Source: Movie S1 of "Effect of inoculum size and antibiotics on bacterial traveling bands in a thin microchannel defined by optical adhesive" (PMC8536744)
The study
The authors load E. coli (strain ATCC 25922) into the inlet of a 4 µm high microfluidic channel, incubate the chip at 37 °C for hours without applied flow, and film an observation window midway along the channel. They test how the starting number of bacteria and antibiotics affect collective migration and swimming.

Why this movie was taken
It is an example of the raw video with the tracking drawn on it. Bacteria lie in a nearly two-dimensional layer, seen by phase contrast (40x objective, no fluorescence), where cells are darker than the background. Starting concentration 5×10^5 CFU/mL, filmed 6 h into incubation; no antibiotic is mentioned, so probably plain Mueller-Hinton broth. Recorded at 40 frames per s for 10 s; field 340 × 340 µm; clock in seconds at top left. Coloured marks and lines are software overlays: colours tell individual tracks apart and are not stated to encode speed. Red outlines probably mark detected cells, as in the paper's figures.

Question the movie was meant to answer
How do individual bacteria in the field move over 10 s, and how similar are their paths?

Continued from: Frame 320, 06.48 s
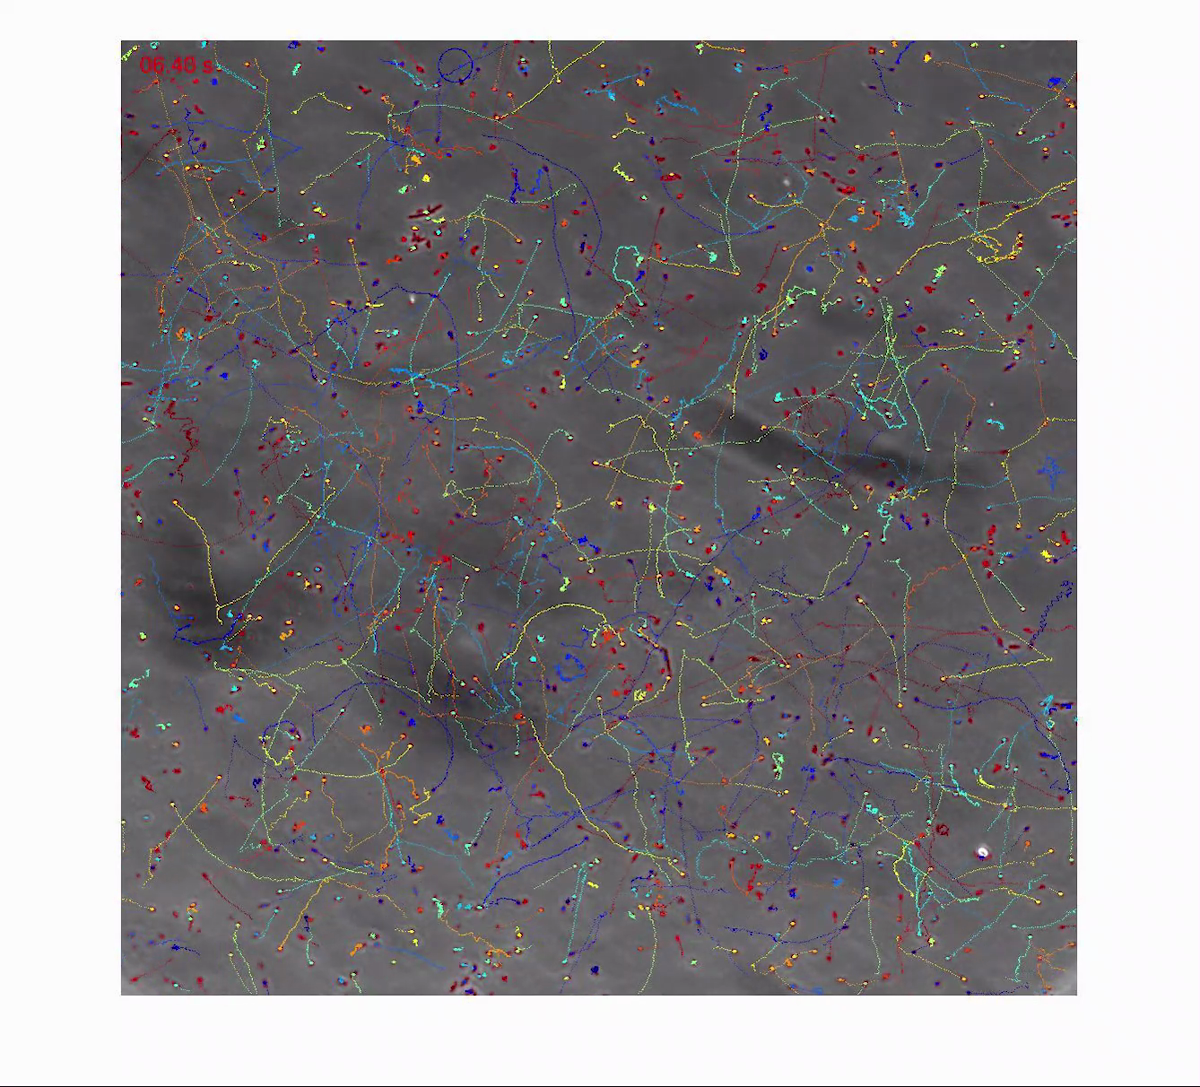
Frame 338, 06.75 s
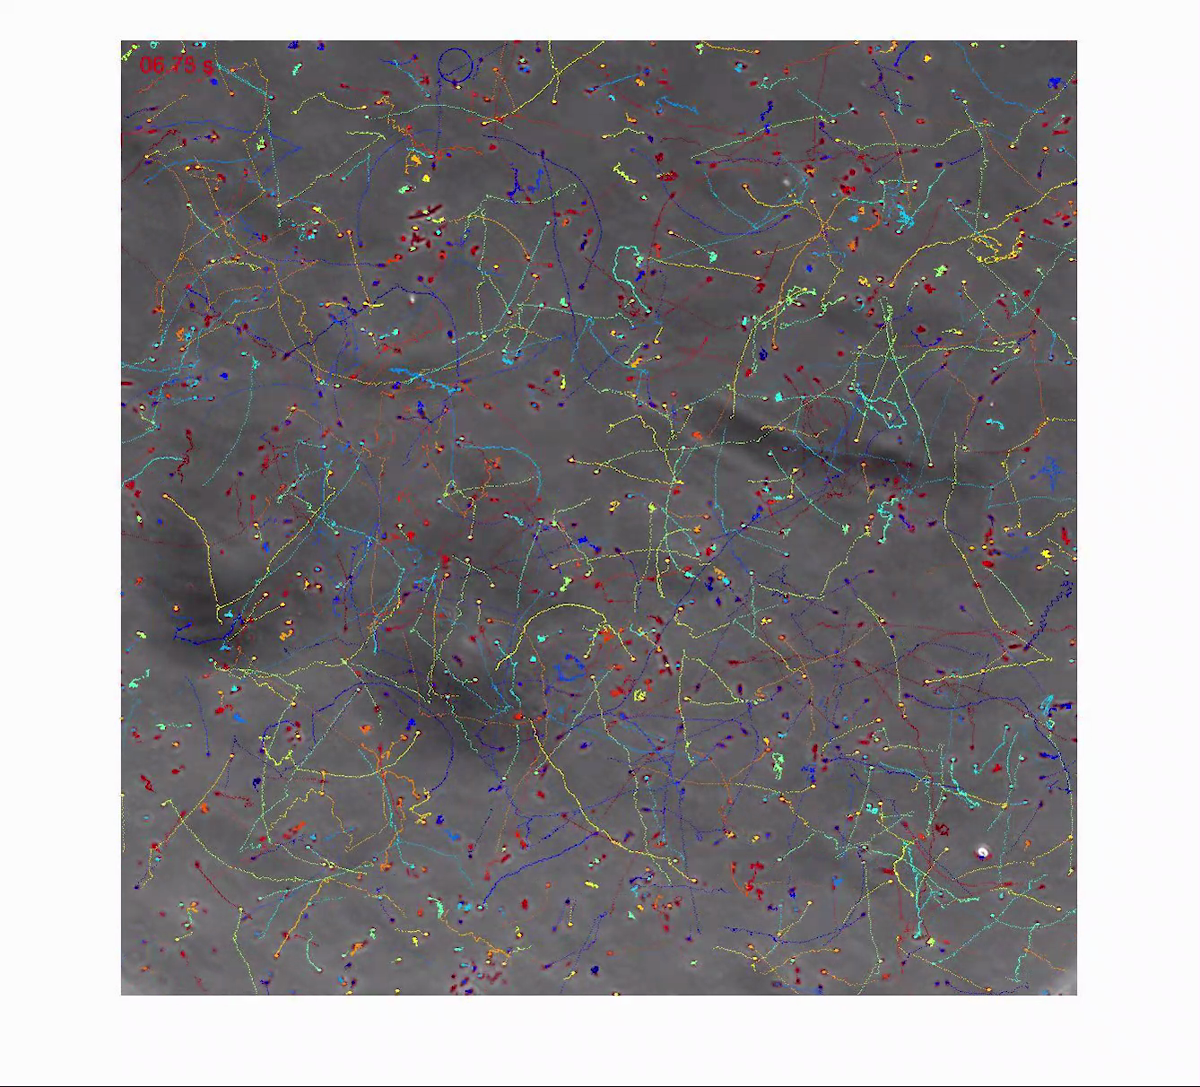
The swimming *E. coli* mostly continue their existing runs over 0.35 s, and two cells compared earlier show that some hold their speed while others slow. The upper-right swimmer heading left gains about 7–8 µm, roughly 21 µm/s, essentially unchanged from 19. The leftward swimmer at the lower right gains only about 6 µm, near 17 µm/s, down from about 30, while curving gently upward. With no sharp kink, its flagellar bundle probably stays intact while thrust or distance from a wall varies. The slow cell climbing beside the left dark patch adds about 4 µm, again near 12 µm/s.

Below the dark streak another cell moves down the field by about 6 µm, across these leftward runs, so no shared drift appears. The long arc left of center is lost, probably through failed linking. The circling cell and the clustered longer rods remain in place.

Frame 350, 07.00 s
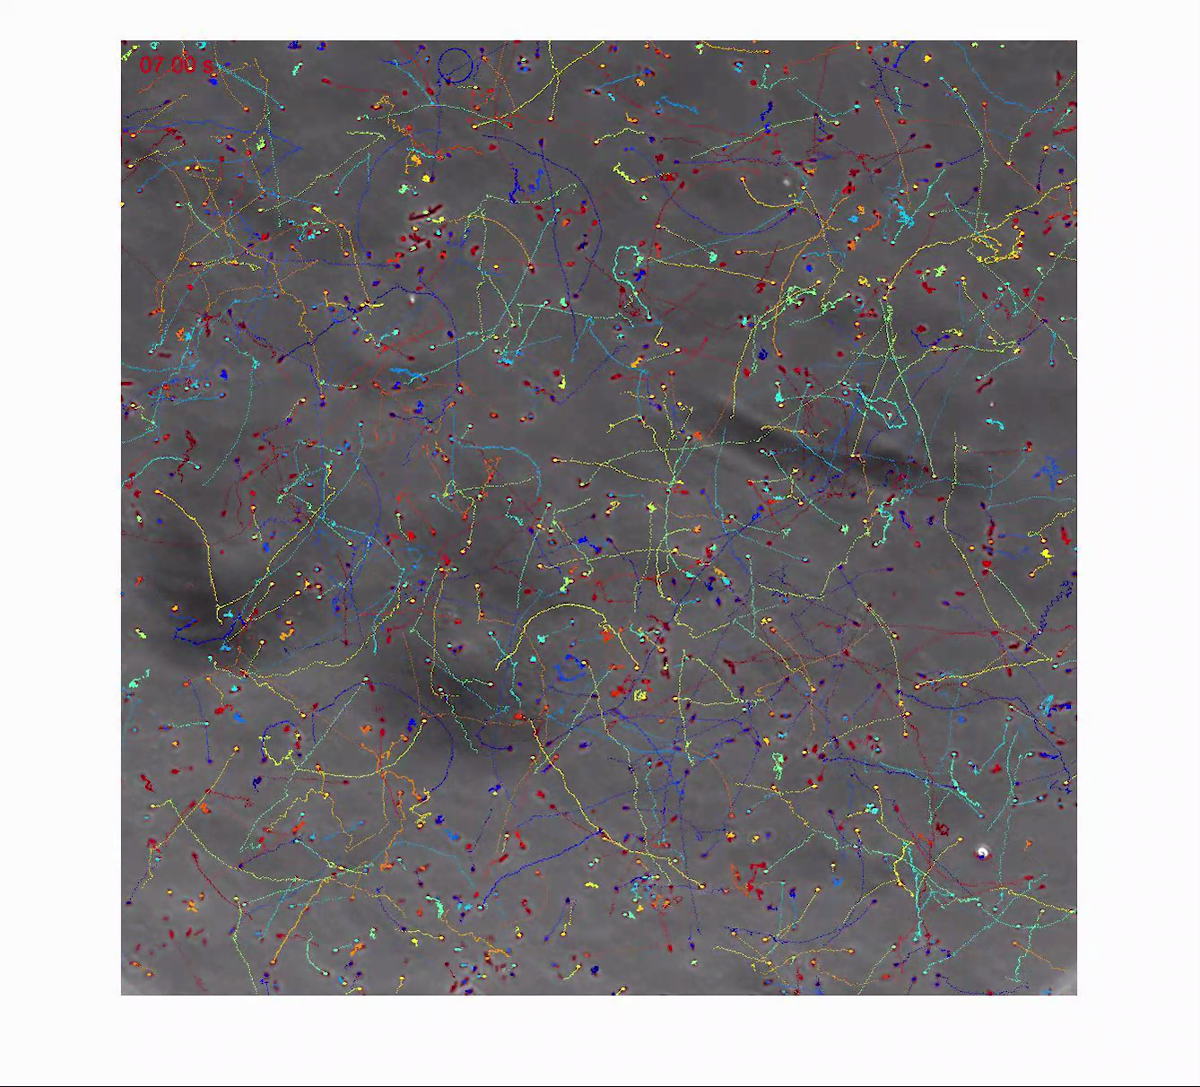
The swimming *E. coli* mostly prolong runs already under way, which fits flagellar bundles staying intact over this 0.25 s. The lower-left swimmer on the smooth upward sweep adds about 5 µm (about 20 µm/s) and keeps bending the same way without a kink, supporting steady wall drag over a tumble. The leftward swimmer at the lower right gains about 4–5 µm, near 18 µm/s. That matches its last pace and stays well below its earlier 30, so the slowing lasts and may mean less thrust or a nearer wall.

Other runs stay unrelated: left of the dark streak a cell moves left at about 20–24 µm/s, while one below the streak's right end moves down the field at roughly 20. The slow cell beside the left dark patch still creeps about 3 µm.

The long arc across the left-center field disappears abruptly, as lost linkage would produce. The circling cell and clustered longer rods stay in place.

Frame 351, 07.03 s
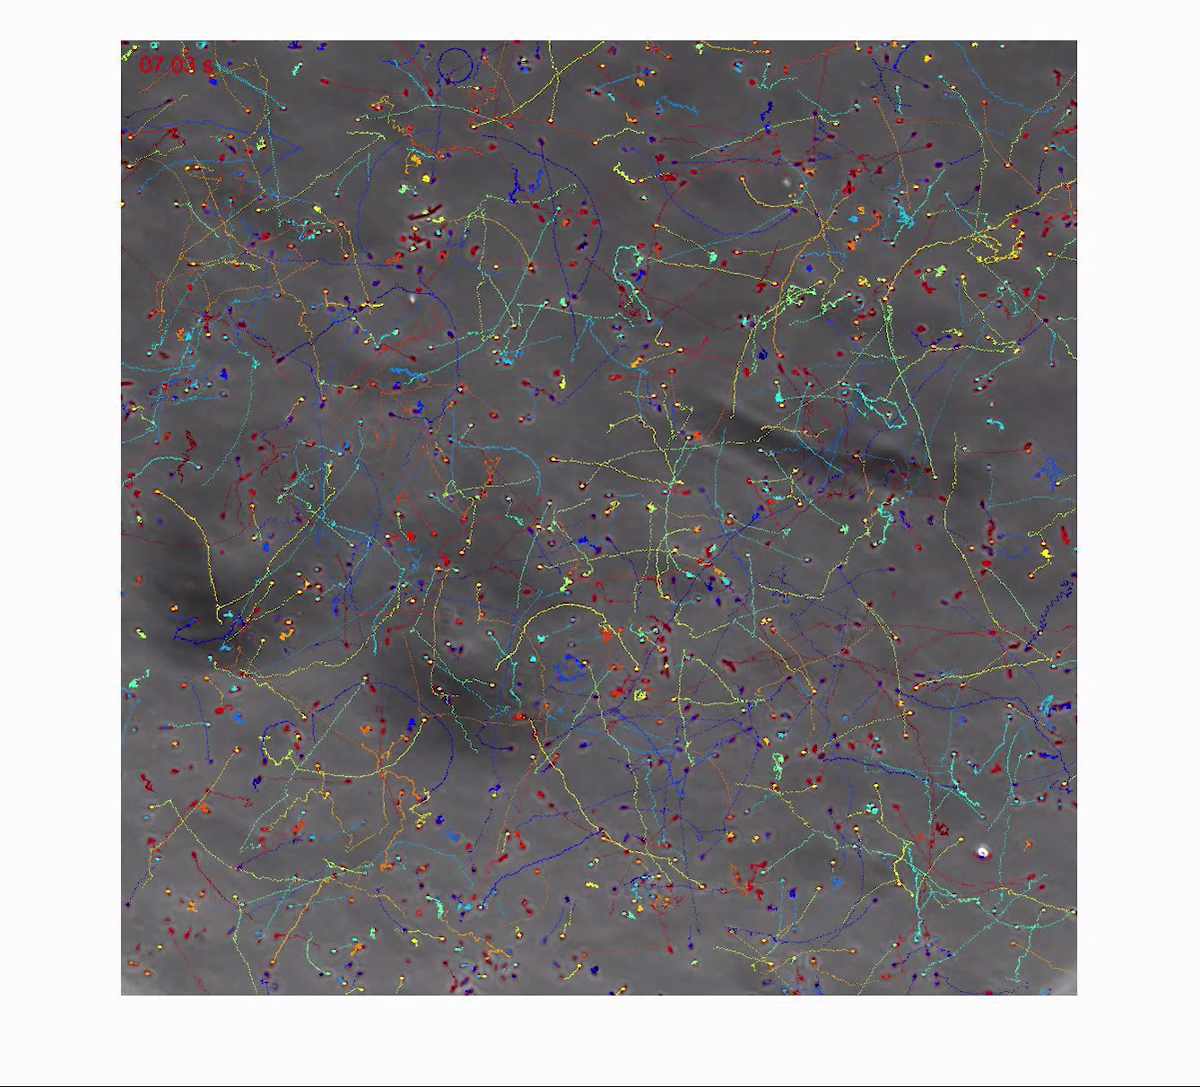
The swimming *E. coli* mostly carry on with the runs already under way: this is one 25 ms camera step, too short for most tumbles to play out. Where a shift can be seen, it is well under a micrometre, as expected at 20–30 µm/s. The cells therefore give no new evidence about reorientation, speed change or shared heading.

The losses matter more for interpretation. Above the dark streak, the long straight track running down to it disappears in one step, far too fast for any cell to have retraced that path. To the right of the streak, a compact track around a cell or pair of cells also goes, yet small dark bodies remain there, which favours lost linkage over departure.

Near the right edge, the regular zigzag track persists unchanged. Its even spacing probably records a body wobbling against its rotating flagella, although 40 frames per second may undersample that rotation. The circle near the top edge and the clustered longer rods stay put.

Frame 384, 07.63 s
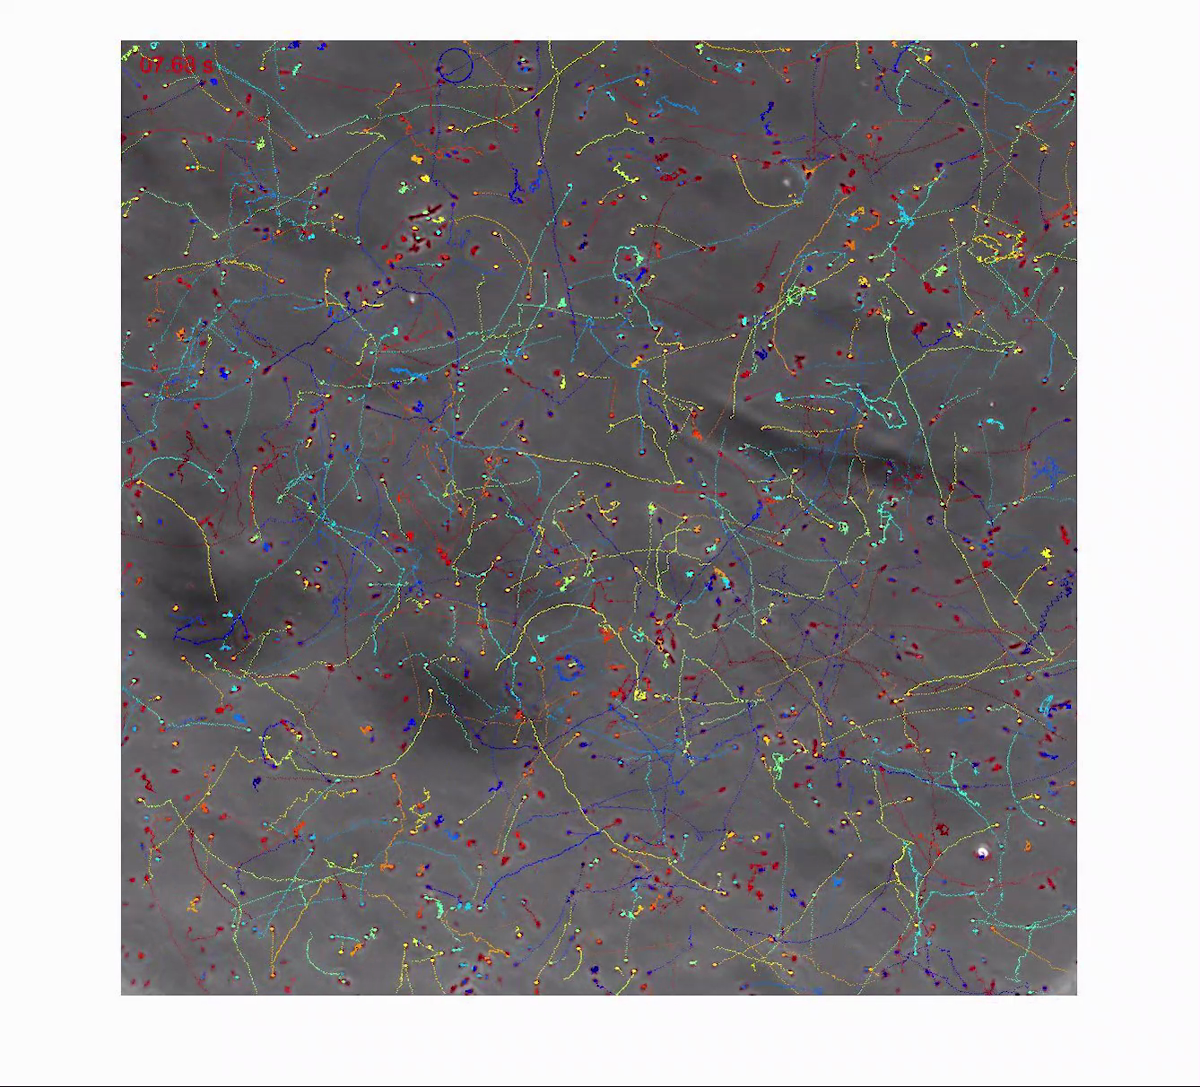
The swimming *E. coli* keep curving along their runs, and opposite bends suggest that both channel walls are steering cells. Over 0.65 s (clock about 07.68 s), the lower-left swimmer on the smooth sweep adds about 11 µm (17 µm/s) and now heads almost straight up the field, turning counterclockwise without a kink. Left of the bright spot in the upper right, another cell gains about 9 µm (13 µm/s) and rounds an arc clockwise. In other work, *E. coli* beside a solid surface circles clockwise when viewed from above it (PMC13078776), so cells beside facing walls should appear to turn oppositely. Depth is not measured here, so wall assignment remains a guess.

The slow swimmer leaving the left dark patch adds about 8 µm and bends leftward, while the leftward swimmer at the lower right gains about 10 µm. At roughly 12 and 15 µm/s, both continue near their recent speeds rather than stopping.

Several long tracks above the dark streak are lost, probably through failed linking. The circling cell and clustered rods stay put; no shared heading emerges.

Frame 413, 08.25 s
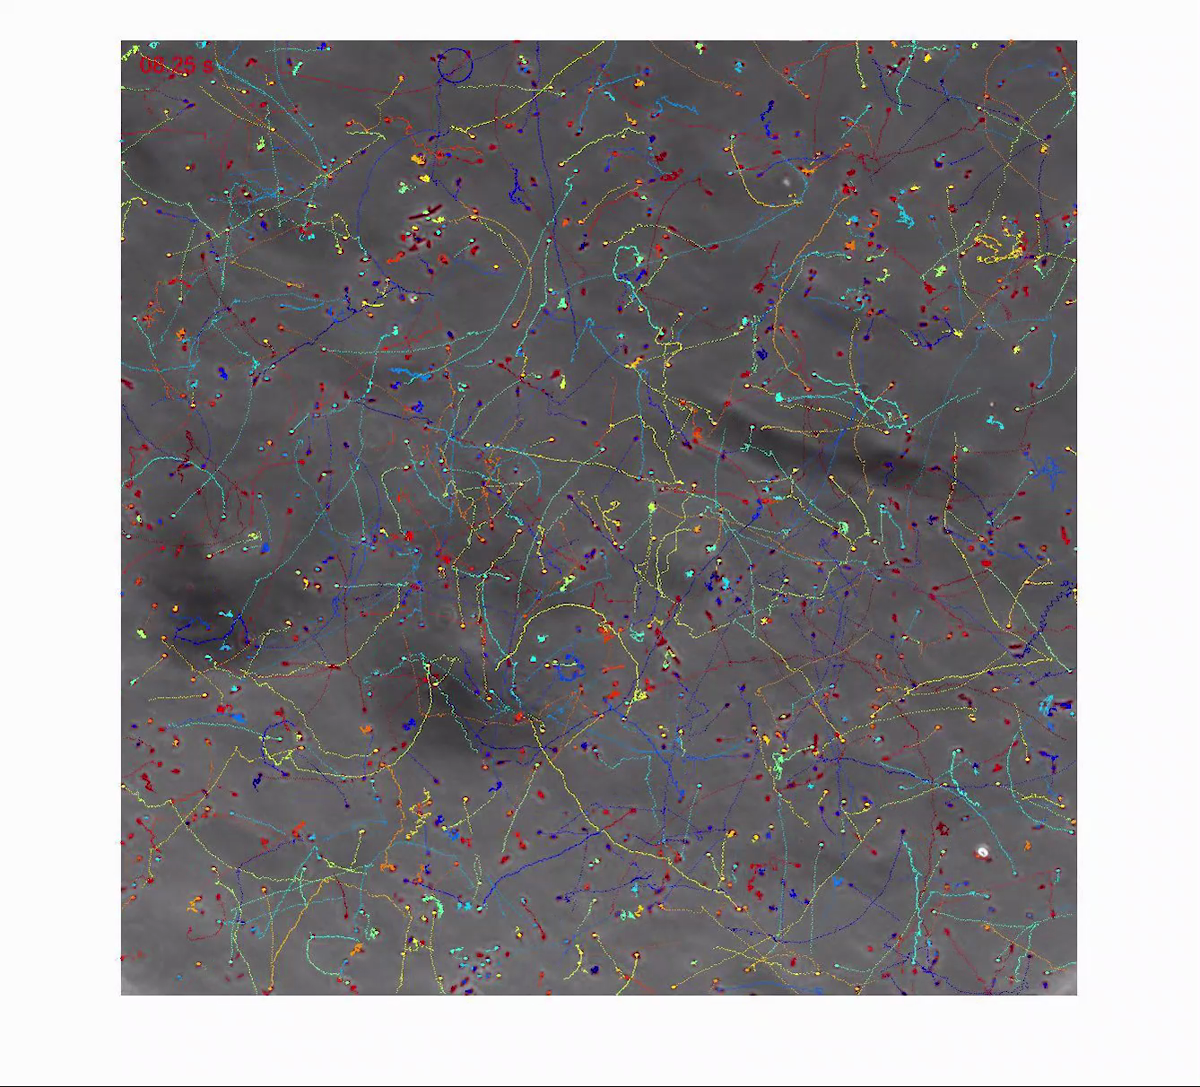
The swimming *E. coli* keep pairing sustained thrust with either straight or curved travel, so wall steering varies from cell to cell. Over about 0.58 s, one swimmer to the right of the clustered longer rods adds about 11 µm along a smooth clockwise arc (around 18 µm/s). Above the left dark patch, another has arced over and heads down the field, also clockwise, adding about 9–10 µm (roughly 16 µm/s). Bends this gradual fit uneven drag beside a wall, with the flagellar bundle intact, better than tumbles. By contrast, the cell left of the dark streak prolongs its leftward run by about 12 µm, nearly straight, near 21 µm/s.

The clockwise swimmer beside the bright spot now heads up the field and gains about 7 µm, roughly 12 µm/s, little changed from 13, so it keeps a slow but steady pace.

The slow cell from the left dark patch reaches the left edge and leaves the field, still swimming. The circling cell and clustered rods stay put, and headings remain mixed.

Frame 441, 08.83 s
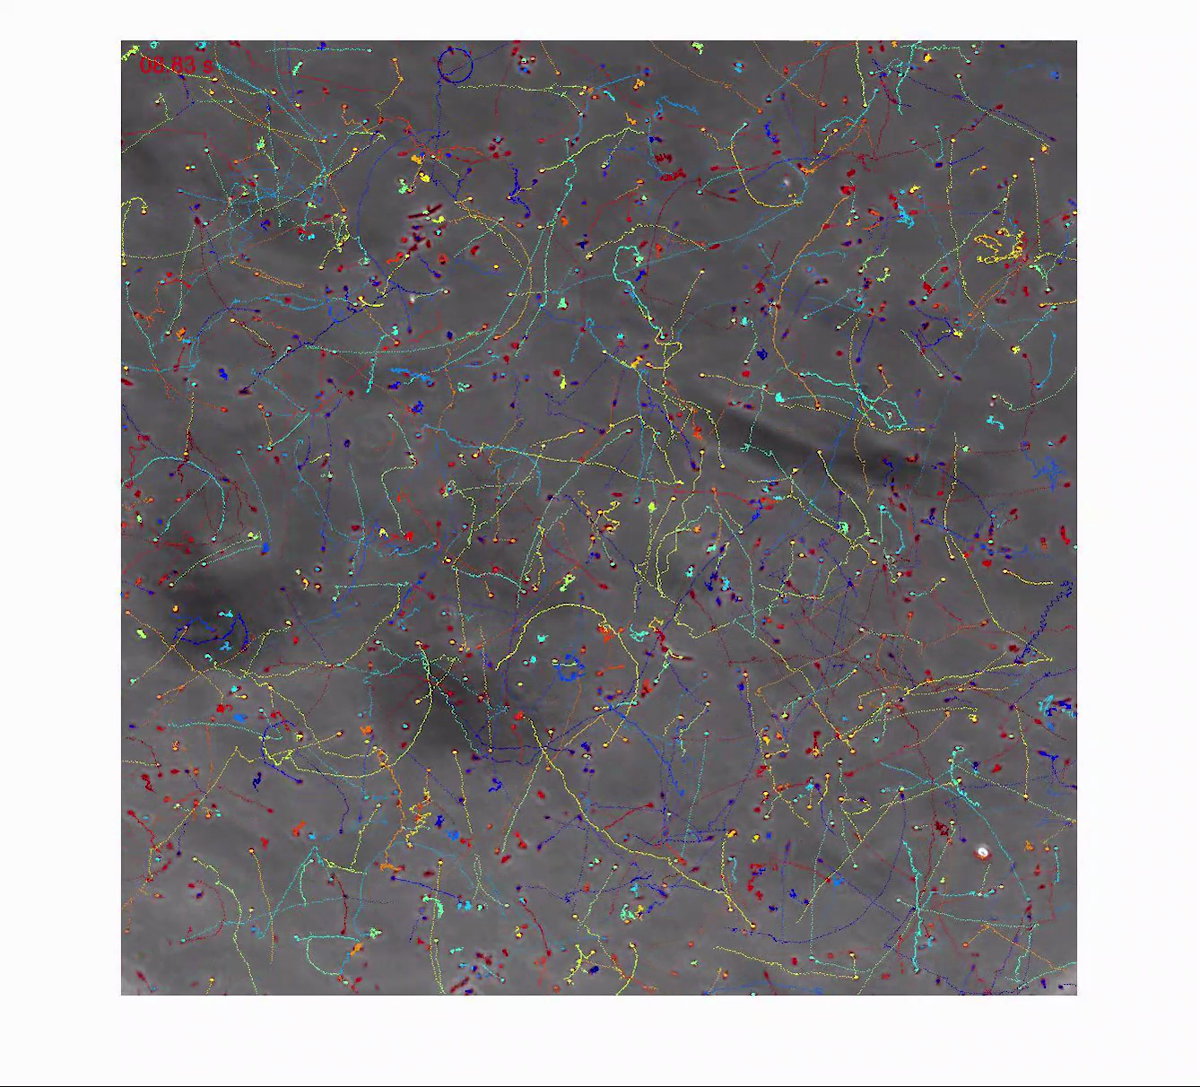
The swimming *E. coli* stay split between travelling cells and cells whose movement keeps them local. Over about 0.58 s, one swimmer above the left end of the dark streak gains roughly 17 µm up the field, about 29 µm/s. To the right of the top-edge circle, one cell adds about 12 µm rightward (21 µm/s), while its neighbour hovers for about 0.3 s and then leaves toward the lower right, a pause and new heading that fit a tumble. The cell leaving the dark patch on a long path adds about 8 µm toward the lower right, near 14 µm/s. Where paths are smooth, flagellar bundles probably hold, with thrust or wall drag setting the speed.

Just right of that patch, the ragged ring about 10 µm across is two arcs made by two slow cells, not one orbit. One has parked at the end of its arc, and the other creeps to and fro along the lower arc, so both are probably partly stuck or weakly driven.

A compact scribble at the lower right vanishes abruptly, as do several long paths, probably through failed linking. The top-edge cell keeps circling, the clustered longer rods stay put, and headings remain mixed.

